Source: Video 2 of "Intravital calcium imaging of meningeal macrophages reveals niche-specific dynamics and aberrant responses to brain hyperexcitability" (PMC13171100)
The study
The authors use two-photon microscopy through a chronic cranial window over intact dura in awake, head-fixed mice, free to run on a wheel, to study calcium signals in macrophages of the meninges, at rest and around cortical spreading depolarization (CSD), a slowly propagating wave of neuronal and astrocyte depolarization.

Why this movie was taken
It is an example recording before, during and after one CSD, triggered by a brief pinprick of the frontal cortex away from the window. Mice are Pf4-Cre:Ai162, so meningeal macrophages express the calcium sensor GCaMP6s (green, brighter when calcium rises). Red is probably the TRITC-dextran given intravenously to label vessels; the caption does not say, nor what the red or yellow cell-like spots are. Single panel, with a phase label (PreCSD, PostCSD) and a clock, apparently h:min:s, running to about 1 h; the protocol is 30 min baseline, 1 min CSD, 30 min after. The arrow, arrowhead and asterisk each mark one macrophage. Pretreatment is not stated for this movie. Scale bar 50 µm.

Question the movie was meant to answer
Does calcium activity in individual meningeal macrophages differ before, during and after a CSD, and if so, in which cells and when?

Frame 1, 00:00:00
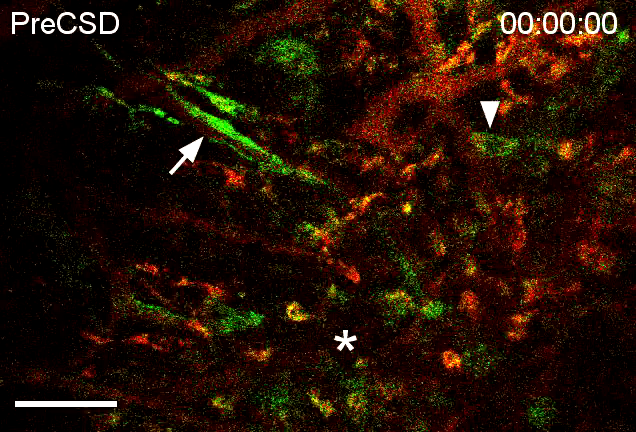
Macrophages that live in the meninges, the membranes covering the cortex, patrol this tissue beside blood vessels and within the connective tissue between them. They take up debris and plasma-derived material, and they sense mediators such as ATP through receptors that can raise cytosolic calcium. Here GCaMP6s reports that calcium in Pf4-lineage cells of an awake mouse. The pinprick will launch a CSD, which in other work releases potassium, glutamate and ATP from cortex and activates meningeal pain fibres. The test is whether these signals, or the accompanying vascular changes, reach the macrophages, and which of them respond.

At baseline the macrophages already differ. The arrow cell is long and spindle-shaped, lies parallel to similar processes, and has strong GCaMP signal; its shape suggests a perivascular macrophage, though no vessel is clearly outlined beside it. The arrowhead cell, stubbier and near a broad branching vessel, probably filled with dextran, is only dimly lit, while almost no signal marks the asterisk cell, consistent with low resting calcium. One frame cannot separate an ongoing transient from high sensor expression or better focus. Spots carrying both signals may be macrophages that have engulfed dextran, or autofluorescent cells.

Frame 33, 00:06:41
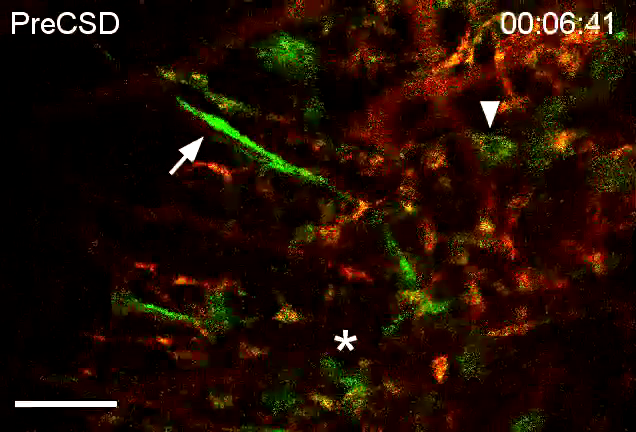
Before any CSD, the meningeal macrophages have ongoing calcium activity, some of it in short sequences through neighbouring cells. The spindle-shaped neighbour lying along the arrow cell is brightest at 1:12, when a rounded cell on its other side also flares. At 1:49 a broad cell above the arrow cell and an elongated one at lower left, about 100 µm away, light up together, and by 3:02 all have faded. The neighbour fires again at 5:29 and the broad cell follows at 6:05. Just below the asterisk, GCaMP signal rises to a peak near 3:39 and then subsides, so that cell, if it is the marked one, was quiet at the start rather than inactive.

Transients of this kind could reflect local receptor activation, such as by ATP, releasing calcium from ER stores; the trigger is not visible. The arrow cell stays bright, suggesting sustained calcium or strong sensor expression, while the arrowhead cell stays dim. A few fragments near the arrow cell vary with its neighbour, so motion in the awake mouse may contribute, but dextran-like bodies hold their brightness. Any CSD response must exceed this baseline.

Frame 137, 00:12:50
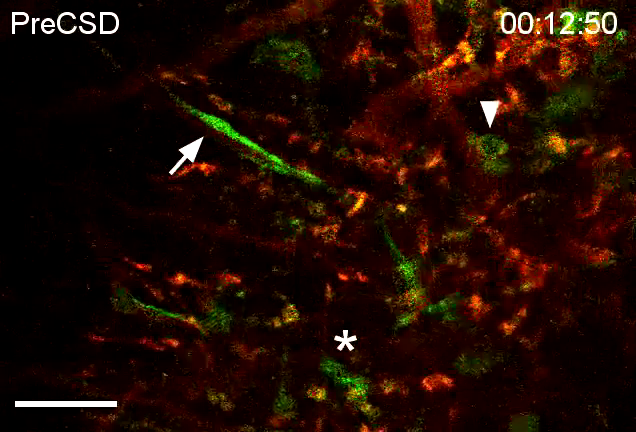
The meningeal macrophages are still signalling on separate schedules before any CSD, and the asterisk cell now fires repeatedly. Its GCaMP signal has a first peak near 9:08, falls, climbs again to a peak near 11:05 along an elongated body, and is back to its low level by about 12:04, where it remains at 12:50. The branched macrophage nearby brightens a little earlier, near 10:28, and fades while the asterisk cell is still lit, so a shared focus shift is an unlikely cause. This strengthens the earlier reading that the cell was quiet rather than inactive. A macrophage beyond the arrowhead cell flashes at 9:08-9:45, again for under half a minute at 11:05 and briefly at 12:45, so neighbouring macrophages differ widely in event duration. The arrow cell stays bright and the arrowhead cell dim.

A rise and fall lasting a minute or more could reflect store release prolonged by calcium entry, but neither is measured here. The lack of field-wide synchrony favours local or cell-intrinsic triggers over a shared signal.

Below the branched macrophage, a cell-like body with little GCaMP signal shifts by several micrometres and rounds up, while its neighbours largely hold position. It may be a motile, dextran-laden immune cell.

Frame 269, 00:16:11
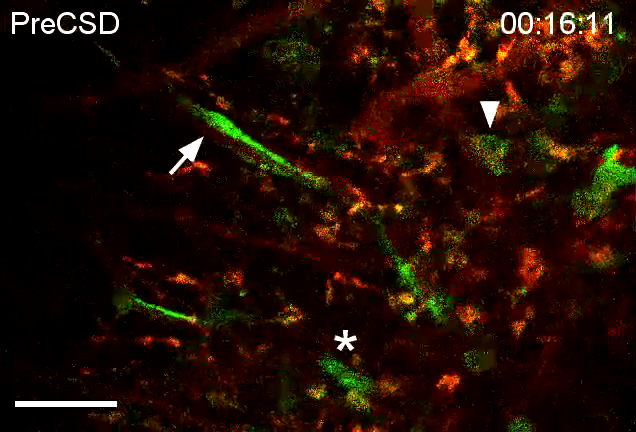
The macrophages keep firing before any CSD, and the quickest of them now fires in repeated bursts. A macrophage at the far right lights up at 15:21, dims by 15:30, is strongly lit at 15:39-15:43, fades by 16:02 and is lit again by 16:11. Events lasting only 10-20 s and repeating within half a minute suggest fast store release and reuptake. Its upper and lower parts vary in relative brightness, so calcium may move through one cell or two touching cells may fire in turn. Nearby dextran-like bodies stay in view, making true calcium rises more likely than focus shifts.

The asterisk cell fires more slowly: its GCaMP signal climbs from about 13:26 to a peak near 14:39, about three and a half minutes after the 11:05 peak, then falls by 15:39 and is rising slightly by 16:11. The broad cell above the arrow cell flares briefly at 13:17 and 14:17, with a brief event in the arrow cell's neighbour between them at 13:35. Here these two cells fire separately, so they are not tightly coupled.

The arrow cell stays bright and the arrowhead cell dim. Between them and the lower edge, a body with little GCaMP signal becomes more compact, probably another motile phagocyte.

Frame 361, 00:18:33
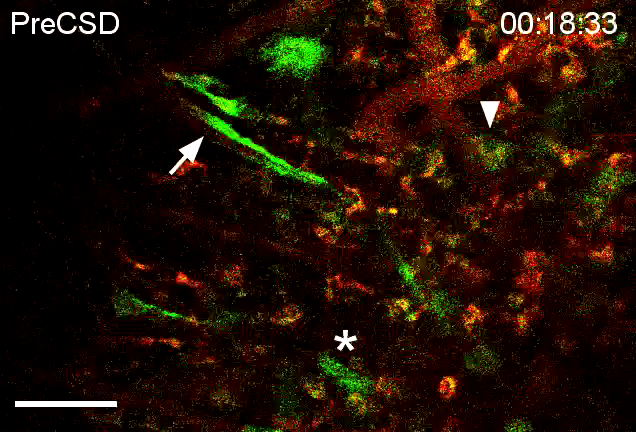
Calcium signalling now appears almost simultaneously in a cluster of neighbouring macrophages, still before any CSD. A small patch of the cell beside the arrow cell lights up alone at 18:10 and is gone by 18:24. Then, within about five seconds, that cell along its body and the broad cell above it both go from baseline to bright at 18:33, just as the arrow cell's GCaMP signal strengthens toward its far end. Such tight timing suggests a shared local cue such as ATP, or a signal passed between cells; the patch may have been a failed start. Chance overlap is possible, since the two cells fired separately near 13:17-14:17. The lower-left and far-right cells do not step up with them, which argues against a focus shift.

The asterisk cell peaks again near 16:47, some two minutes after its last peak, drops by 17:24 and partly recovers by 18:33. The far-right macrophage flares at 16:20, dims, flares near 17:38 and is dim again by 18:10, so its transients can last well under a minute. The arrowhead cell remains low. Clustered as well as isolated events therefore belong to the baseline against which any CSD response must be judged.

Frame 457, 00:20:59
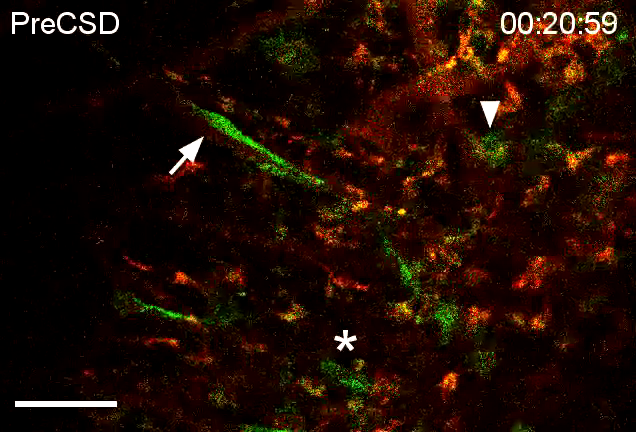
The clustered calcium event ends while macrophages elsewhere keep signalling on their own schedules, still before any CSD. The arrow cell's neighbour and the broad cell above it stay bright to 18:56, weaken by 19:23 and are dim or nearly gone by 19:46. The branching vessel remains visible then, so calcium clearance into stores or out of the cell is more likely than focus loss. The shared decline fits a brief local cue, but does not prove one. The arrow cell's GCaMP signal also eases, mainly toward its far end, so its high calcium is modulated rather than fixed.

The elongated macrophage at lower left flares as the cluster fades, at 19:23-19:46, and is low again by 20:37. The asterisk cell peaks around 19:46-20:09, about three minutes after its last peak, so its recurrence continues at variable intervals. The far-right macrophage is bright at 18:56, nearly lost by 19:46, and bright again at 20:37. The arrowhead cell shows at most a slight rise and remains dim, leaving it the quietest marked cell before CSD.

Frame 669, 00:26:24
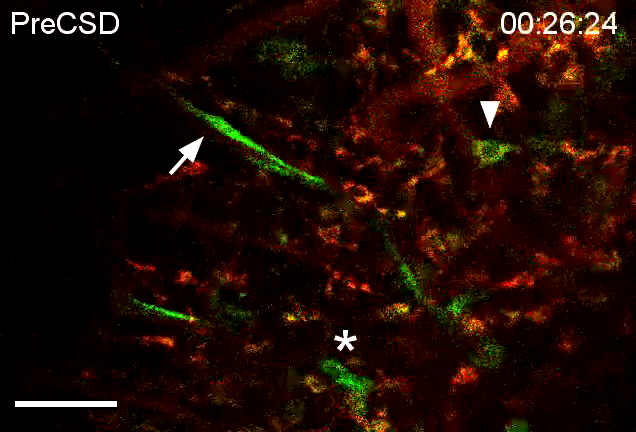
The clustered calcium event recurs before any CSD, involving the same macrophages in a similar order. At 22:50 the arrow cell's neighbour and the broad cell above it are both strongly lit. By 23:39 the neighbour is dark and the broad cell is fading, while the elongated lower-left macrophage, roughly 100 µm away, flares from its swollen end along its process. All three are low by 24:34. The lower-left cell also followed the cluster near 19:23, so chance overlap is now less likely. A spreading cue such as ATP or cell-to-cell signalling could explain the order, but so could separate cells with similar refilling times.

The asterisk cell keeps cycling, bright at 21:54 and 23:39, low at 24:34 and bright again at 26:24. The arrow cell's GCaMP signal strengthens around the cluster, then eases by 25:29. The arrowhead cell rises modestly from 24:34 and is clearer by 26:24, so it may not be silent at baseline, though nearby dextran-like bodies also change appearance and focus may contribute.

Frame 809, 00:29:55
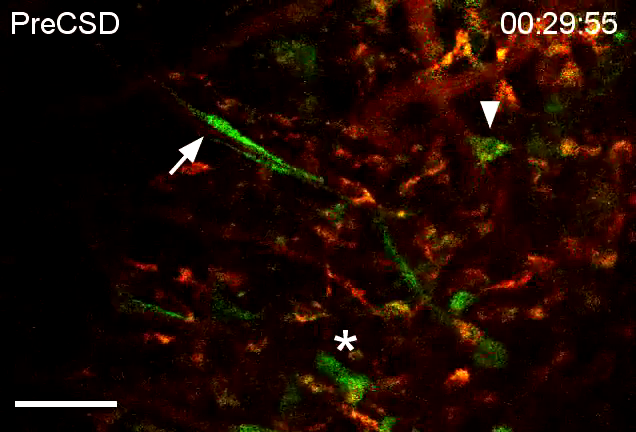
The meningeal macrophages reach the end of baseline still signalling, but mostly one cell at a time. Just above the asterisk, a cell carrying both signals is low in GCaMP until about 28:00, lights up along a leftward extension at 28:05-28:09, and then fills its body, which becomes the brightest structure nearby at 28:24-28:37. By 28:51 it is nearly back to baseline. The spread from extension to body suggests a calcium wave that began in the process. Such a transient supports reading this double-signal body as a living macrophage that took up dextran rather than an autofluorescent cell, though two touching cells remain possible.

The clustered event near the arrow cell does not visibly return in the six minutes after 23:39, and the lower-left macrophage slowly dims. This weakens the idea of similar refilling times and favours an occasional local cue.

The asterisk cell stays lit with only small fluctuations, so its calcium may now be more sustained. The arrow cell remains bright and the arrowhead cell modest, dipping around 27:33-28:46. Near the branched macrophage, a small GCaMP-positive cell becomes compact, suggesting rounding or a focus change.

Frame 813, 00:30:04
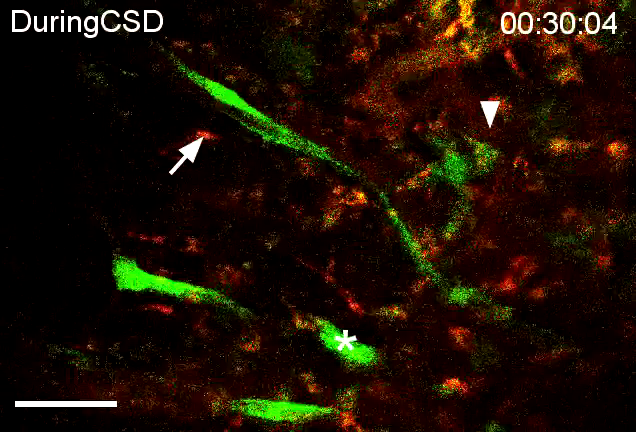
Several meningeal macrophages now have high calcium at once as the CSD phase begins, a broader event than the baseline clusters. Five seconds earlier by the clock, the lower-left cell was a faint strand and the asterisk cell moderate. Both now have intense GCaMP signal along most of their bodies, as does a macrophage at the lower edge. A cell body beside the arrowhead cell, invisible before, is also bright, and the arrow cell's signal has strengthened.

The meninges deform at the same moment. The lower-left cell is displaced by about 16 µm, the asterisk cell by 11 µm and the arrowhead cell by only 5 µm in another direction, so the tissue shears rather than shifts as a block; shearing of this kind accompanies CSD in other work (PMC10942541). The branching vessel also loses much of its dextran signal, so the focal plane has probably changed and some cells may just have entered it. Dextran-like bodies have not brightened in parallel, however, which favours a real calcium rise in at least the lower-left and asterisk cells. ATP or other mediators reaching the meninges could open calcium channels or release stores, but the deformation itself could act mechanically.

The response is selective: the broad cell above the arrow cell stays dim, and the arrowhead cell, still recognisable by its triangular shape, keeps its modest signal. One CSD frame cannot show onset or duration.

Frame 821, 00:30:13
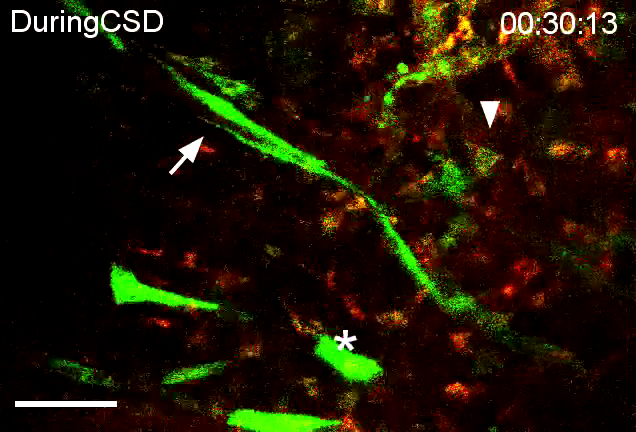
The calcium response is spreading to more meningeal macrophages and intensifying in those already active. The lower-left, asterisk and lower-edge cells stay intensely lit. The arrow cell fills along its whole length by 30:13, and its spindle-shaped neighbour, a member of the baseline clusters, lights up by 30:08, as does a curved structure around the bend of the branching vessel. By 30:13 the branched macrophage beyond the arrow cell's far end brightens strongly, almost joining it in one line, and another elongated macrophage appears beyond the arrow cell's near end, with small cells at lower left. The broad cell above the arrow cell does not respond, although it fired with the neighbour at baseline, so the CSD-linked cue does not simply replay those clusters.

In awake mice a CSD-evoked calcium wave crosses meningeal afferents at 3.8 mm/min, about 63 µm/s (PMC10942541), and would cross this field in roughly five seconds. Recruitment here takes about ten. That suits a passing wave followed by a slower mediator such as ATP, but shows no clean front. The tissue moves partway back, by 2-6 µm, so some structures may simply enter focus; dextran-like bodies show no matching brightening, which supports real calcium rises. The arrowhead cell itself shows no response yet.

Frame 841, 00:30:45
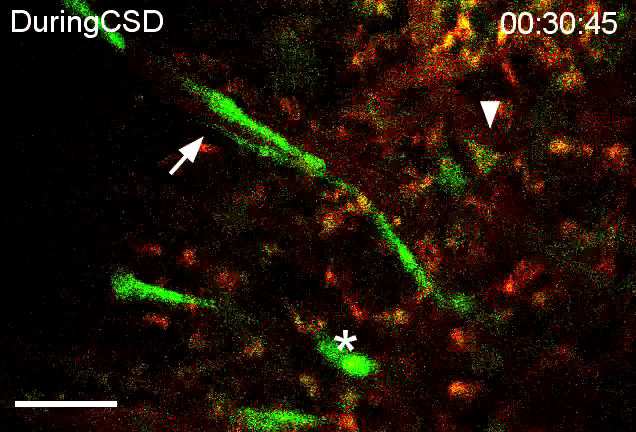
The macrophages' CSD-phase calcium response has passed its peak, and most cells clear calcium together. The curved structure around the branching vessel is the exception: by 30:17 its GCaMP signal reaches right around the bend, as if a calcium wave ran along it, and by 30:22 it is gone, after about 10-15 s. A faint dextran-filled band remains there, which argues against simple focus loss and suggests that it hugs the vessel. It may be a perivascular macrophage, although Pf4-Cre also labels platelets (PMC8037568), so a cell inside the vessel is not excluded.

The arrow cell's neighbour fades over about 20 s and is dark by 30:41. The lower-left, asterisk, lower-edge, arrow and branched macrophages and the body beside the arrowhead cell stay high until about 30:36, then fall to roughly half by 30:43-30:50. So similar a decline in cells spread across the field suggests that one widespread stimulus ends, perhaps as ATP is cleared and pumps restore low calcium. The tissue now holds nearly still, so movement does not explain the fall, though the noisier last frame may exaggerate its final step.

The arrowhead cell keeps the same modest signal throughout, so it shows no acute response.

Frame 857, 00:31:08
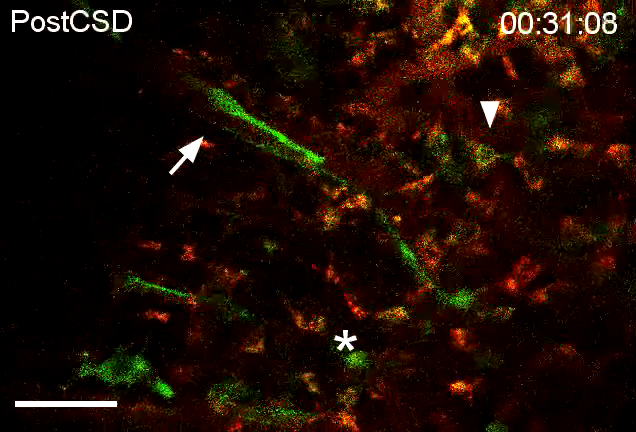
The CSD-phase calcium response is winding down in the first responders while a second, later group of macrophages switches on. The lower-left, asterisk and lower-edge cells lose GCaMP signal steadily, and the lower-left cell shrinks to a thin strand as its swollen end clears. Dextran-like bodies beside them persist, so calcium removal explains this better than focus loss. The arrow cell dims but remains the brightest of the marked cells.

Below the lower-left cell, a branched macrophage that was unseen at 30:49 is strongly lit by 30:59, with a dark centre that is probably the nucleus, from which GCaMP is largely excluded. As it dims at 31:08, a compact body beside it lights up. Between the arrow and arrowhead cells, one cell flares at 30:49 and another nearer the arrowhead strengthens at 30:54-31:03, while the arrowhead cell stays modest.

These handoffs cover roughly 20-30 µm in 5-10 s, far slower than CSD, so a diffusing mediator such as ATP or cell-to-cell signalling is plausible, though independent firing is possible.

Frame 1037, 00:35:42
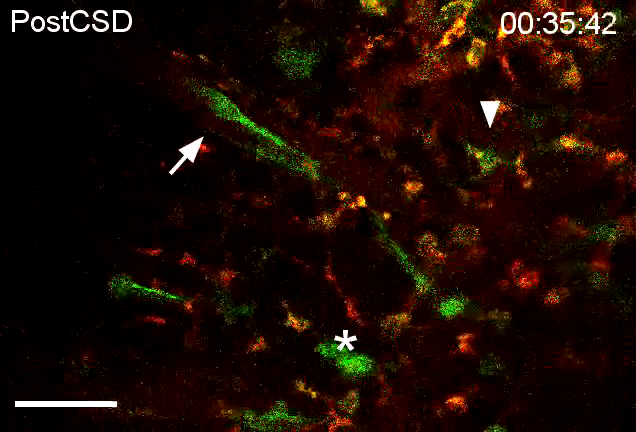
The macrophages have left the CSD-linked surge and returned to individual signalling, with one possible late responder. The branched cell at lower left is dark by 31:53, so its late activation was brief. The asterisk cell falls below its baseline level until 32:39, lights up along its body to a peak near 33:34, dips at 34:57 and is bright again at 35:42. This resembles its baseline cycling, perhaps after stores refilled. The lower-left macrophage nearly disappears at 32:39 but is lit again, swollen end included, near 35:33.

The branched macrophage beyond the arrow cell rises again from about 32:40 to a peak near 34:20-34:34, roughly twice its late-baseline level, and falls by 35:47. A second rise minutes after the wave could reflect slower mediators from the meninges or cortex. The arrow cell strengthens slightly at the same time and a compact body near the broad cell's position becomes clearer, so a slow focus change may contribute.

The arrowhead cell dims a little after the surge and regains its previous modest signal by about 34:00. Its short processes are easier to see, but its calcium is no higher than before CSD.

The branching vessel stays much fainter than at baseline, so the plane has not fully returned and brightness before and after CSD must be compared with care.

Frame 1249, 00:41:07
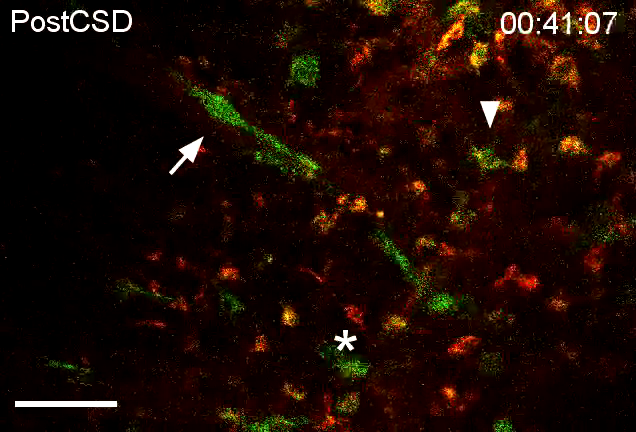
The macrophages again signal mostly on their own schedules after the CSD, much as they did at baseline. The asterisk cell is bright at 35:42, falls over the next minute or so, peaks again near 39:03 and is low by 40:12. That spacing is within its baseline range of about two to three and a half minutes, so its store release and refilling seem to have resumed. The lower-edge macrophage brightens at 37:37 and 40:08, out of step with the asterisk cell, so no shared signal appears to drive both. The lower-left cell fades by 37:32, recovers weakly near 39:20 and fades again.

A compact cell near the broad cell's position reaches a steady signal by about 36:30 and holds it, at roughly a quarter of the broad cell's baseline flares. Sustained calcium entry could do this, but so constant a signal, slightly displaced from where the broad cell fired, may equally be resting fluorescence of that cell or a neighbour now in focus. The arrowhead cell stays at its pre-CSD level. The arrow cell remains visible along its vessel, whose dextran-filled band now shows on both sides of it, which supports the idea of a perivascular macrophage, but it is dimmer than before CSD.

Above the asterisk, a dextran-like process shortens into a compact body by 38:28, probably a phagocyte retracting.

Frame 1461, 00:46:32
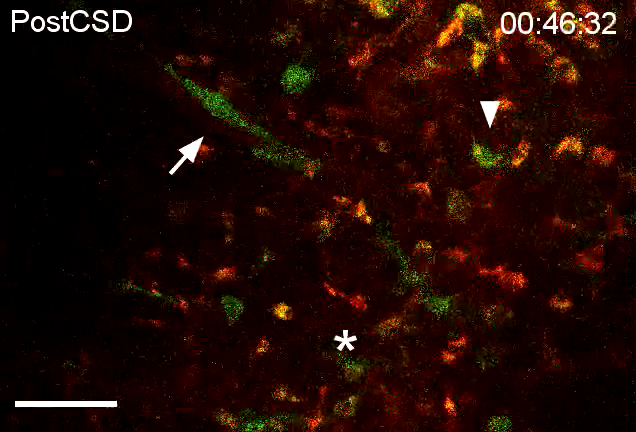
The arrowhead macrophage fires its first clear calcium transient since the CSD. At 42:11-42:21 GCaMP signal lights its body and a short process to more than twice its resting level, and it is back to modest by 42:29. The dextran-like body beside it does not brighten, so this is a calcium event rather than a focus shift. It is isolated and lasts only about 15 s, so a spontaneous event is as likely as a delayed response.

The asterisk macrophage keeps cycling, with peaks near 42:11 and 44:29 and low signal between and after. With the 39:03 peak, the intervals are about 3.1 and 2.3 min, within its baseline range, so its release and refilling are not lastingly altered in timing. Its neighbour carrying both signals fires alone near 43:06 and 43:47, when the asterisk cell is low, so triggers remain local. The compact cell above the arrow cell holds the same steady signal, while the arrow cell weakens, mainly in its far half.

From about 42:00 a diffuse dextran-like haze begins to build between the cells, while dextran-laden bodies keep their brightness. Plasma tracer leaking from meningeal vessels could cause this, as could drift toward a hazier depth.

The dextran-like phagocyte above the asterisk appears to re-extend by 46:32, so its earlier retraction was probably reversible probing.

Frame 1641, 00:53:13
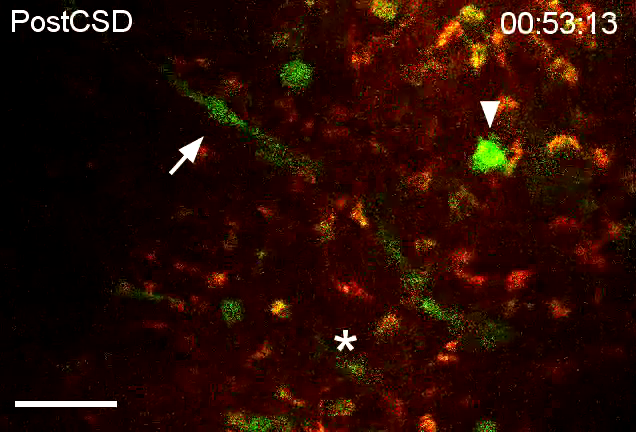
The arrowhead macrophage now has a strong calcium rise, more than 20 minutes after the CSD and far larger than its brief event at 42:16. It remains a fairly dim crescent through 51:59, but by 52:36 intense GCaMP signal fills a compact body about 15-20 µm across, and it is still lit at 53:13. The dextran-like body touching it barely changes, so a focus shift is an unlikely explanation. Such a delay suits slow mediators, perhaps CGRP from meningeal afferents, better than the passing wave itself; CGRP receptors are found on meningeal macrophages (PMC9065921). A chance spontaneous event or cell injury remains possible.

This response is selective. The asterisk cell peaks near 47:18 and, more weakly, near 49:31 and 51:59, so it keeps cycling, while the compact cell above the arrow cell stays steady and the arrow cell weakens further.

The diffuse dextran-like haze keeps building, and the vessel along the arrow cell loses contrast because the tissue beside it brightens while the vessel does not. That pattern fits tracer leaving vessels and is not a simple rise in gain; plasma extravasation after CSD is known from other work (PMC9065921). A depth change could still contribute, and would also dim the arrow cell.

The branched macrophage's lower end reaches toward a faint body nearby by 53:13, which may be an extending process or a neighbouring cell becoming visible.

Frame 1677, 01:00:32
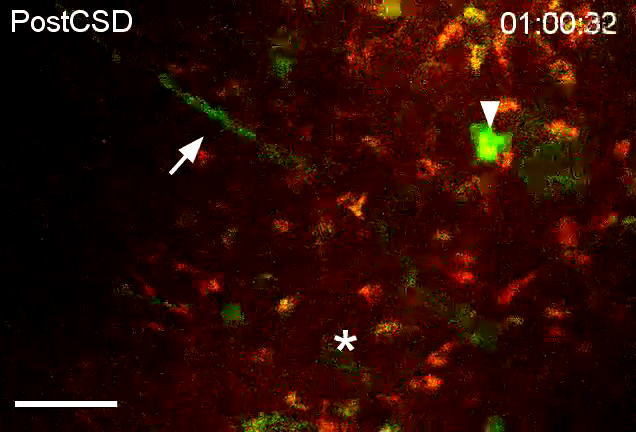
The arrowhead macrophage now fires repeated, large calcium transients, a pattern it did not show at baseline. Its GCaMP signal drops by 53:50, and it then fills the cell and its short projections at 55:03, 56:53, 58:05 and 59:55-1:00:32, returning to a dim crescent between each. The spacing is roughly 1-2 min, although views over half a minute apart may miss some events. Recovery between peaks makes lasting injury unlikely and suggests store release and refilling, while adjacent dextran-like bodies stay comparatively steady. Slow post-CSD mediators remain plausible, but one recording cannot exclude spontaneous firing.

The asterisk cell fires one more clear transient at 55:03, in the same view as the arrowhead cell, and then stays low for over five minutes, longer than any earlier gap. The arrow cell remains weaker than at baseline. The marked cells thus show three courses: delayed activation, an acute CSD-phase rise followed by cycling, and an acute rise followed by decline.

The diffuse dextran-like haze reaches about twice its earlier level and vessel outlines are nearly lost, which fits tracer leakage, though a depth change may add to it and to the fading of the arrow and lower-left cells. The branched macrophage's apparent extension now looks more like a neighbouring cell, because its rounded end persists as the link fades. Beyond the arrowhead cell, a broad GCaMP haze emerges, perhaps another macrophage slightly out of focus.

